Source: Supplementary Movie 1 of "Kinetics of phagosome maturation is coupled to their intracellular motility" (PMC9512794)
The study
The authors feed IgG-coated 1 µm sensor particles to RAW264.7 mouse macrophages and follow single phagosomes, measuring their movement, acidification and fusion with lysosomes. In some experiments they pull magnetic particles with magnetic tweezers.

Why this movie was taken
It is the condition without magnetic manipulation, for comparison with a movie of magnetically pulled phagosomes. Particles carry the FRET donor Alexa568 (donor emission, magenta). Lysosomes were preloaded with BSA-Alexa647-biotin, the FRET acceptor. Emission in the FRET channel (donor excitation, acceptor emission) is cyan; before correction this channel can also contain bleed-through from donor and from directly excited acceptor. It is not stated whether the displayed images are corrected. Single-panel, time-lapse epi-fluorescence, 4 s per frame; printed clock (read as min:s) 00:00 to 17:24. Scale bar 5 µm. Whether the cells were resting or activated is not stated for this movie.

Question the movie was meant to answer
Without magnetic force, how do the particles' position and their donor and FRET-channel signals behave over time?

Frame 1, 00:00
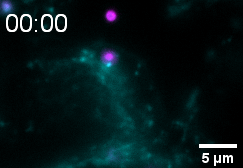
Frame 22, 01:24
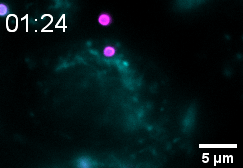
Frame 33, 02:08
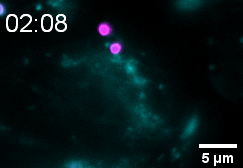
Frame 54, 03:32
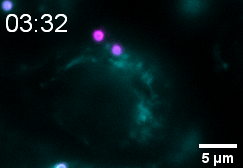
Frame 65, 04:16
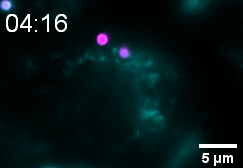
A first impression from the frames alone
Neighbouring particles on one cell diverge: one gains acceptor signal, the other does not for 17 minutes. Seen: both start donor-dominated. The margin particle moves steadily to a mixed signal (04:16, 07:24, 13:00), while the outer one stays donor-dominated to 17:24 although lysosomes sit next to it (11:52-14:52). Follows: shared illumination, bleed-through and bleaching would affect both, so the difference is local. Inference: competence to fuse is set by the individual compartment (sealing, or Rab and phosphoinositide identity), not by access to lysosomes in that part of the cell. Alternatives are incomplete uptake or less biotin-binding protein on this particle.

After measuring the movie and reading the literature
Two beads, one cell: only one matures
In one pair of beads at the edge of one macrophage, one clearly picked up lysosome contents within 17 minutes and the other gained almost nothing, but the second began outside the lysosome-filled part of the cell and was never shown to have been swallowed.

What cannot be settled comes first: no test of sealing, pH or compartment identity can be run on this movie, so the proposed cause, fusion competence set by the individual compartment, is untested. The evidence is one pair of beads in one cell.

In that pair the divergence is real. Both beads start with nearly equal donor brightness and a low ratio near 0.2, consistent with bleed-through. The margin bead then loses 48% of its donor while its FRET-channel signal more than doubles, to a ratio near 1.0. The outer bead loses 12% and stays at 0.19-0.23 in focused frames. Falling donor with rising FRET is the authors' signature of lysosomal content delivery (Fig. 2c).

'Does not gain' must be narrowed. Measured only on the side facing away from lysosomes, the outer bead rises from 0.194 to 0.240, about 6% of the margin bead's rise; this may be trace exchange or residual haze. It was out of focus from 05:08 to about 08:50. Puncta lie within 1.3 um in 36 of 262 frames, 17 of them focused. The margin bead's onset is about 04:30-05:00 by threshold, though a poor sigmoid fit extrapolates to 2 minutes.

Equal access does not hold. At time zero the outer bead lies 2.8-3.8 um outside the lysosome haze and the margin bead 0.9-2.2 um inside, at all four thresholds. The outer bead reaches the haze edge around two to three minutes and stays shallower. The simplest inference is a bound, partly enclosed or young phagosome beside an older one. Waits of about ten minutes are ordinary in the paper's examples, and one study shows 25 minutes under excess Rab20 (PMC4004979). Against this, over 14 minutes of near-silence after arrival is long, lysosomes do reach the bead late, similar speeds give no support to slower transport, and the haze does not mark the cell's true edge. A sealed, slow phagosome therefore remains possible.

Movie 2 agrees in part: the bead in the lysosome cloud rises from 0.26 to 1.38; four of five peripheral segments stay at or below 0.34, while one reaches 0.45.

The nearest known work is the source paper. It states that fusion rates differ greatly within one cell, and colours them by cell in Figs 2e and 3d,e, some near zero. Left as new is only this unremarked pair, with uptake uncontrolled. Interest is low unless a sealing assay places the outer bead inside.

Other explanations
1) Sealed phagosome slow or unable to fuse (first reader). For: puncta touch it 13:24-15:30 with little change in its own signal; long silence after arrival. Against: widefield contact is not docking, focused contacts last 24 s or less, sealing not shown; access was not equal. About 0.20. 2) Poor particle or weak acceptor capture. Against: donor on streptavidin is as bright as its partner's (22,500 vs 21,500); paper says FRET need not involve biotin binding and plateau is not donor saturation. Binding capacity untested here. About 0.05. 3) Slower transport, the paper's model. Net 36-s speeds are similar (0.0147 vs 0.0172 um/s), which goes against it, but include whole-cell drift. About 0.07. 4) Imaging artefact. Against: donor loss 48% vs 12% with opposite FRET-channel change; outer bead in focus before and after. Explains part of the early tint only. About 0.03.

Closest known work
PMC9512794 (opened; source, nearest): same assay, states and plots within-cell divergence including near-zero FRET rates, attributed to motility. Left as new: only this pair as an unremarked example. PMC4004979 (opened by passages): single phagosomes in macrophages acquire lysotracker at about 10 min; EGFP-Rab20 prevents it for 25 min, with Rab5a/PI3P extended; shows a sealed phagosome can wait this long; not same-cell pairs. PMC2699028 (opened by passages): beads in epithelial cells, a quencher antibody separates outside from inside beads, acidification and fusion timed separately; different cell and receptor. PMC3485219 and PMC4752818 (abstract openings only): maturation kinetics, dynein transport toward lysosomes.

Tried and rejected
Duplicated frames: none. Bleaching and shared illumination: rejected by unequal donor loss. Adjacent puncta as the whole cause of the late outer rise: rejected in part by the far-side test. Haze boundary as an artefact of one threshold: rejected, 4 of 4 thresholds agree at frames 1, 11 and 21; at frame 41 they disagree (-1.0 to +0.7 um). Step correlation between beads: mixed signs, uninformative. Third bead (top left) is cut by the frame edge: raw ratio about 0.9 early, 1.7 late, not background-corrected (an earlier attempt failed). Movie 2 tracks on the scale-bar text ignored.

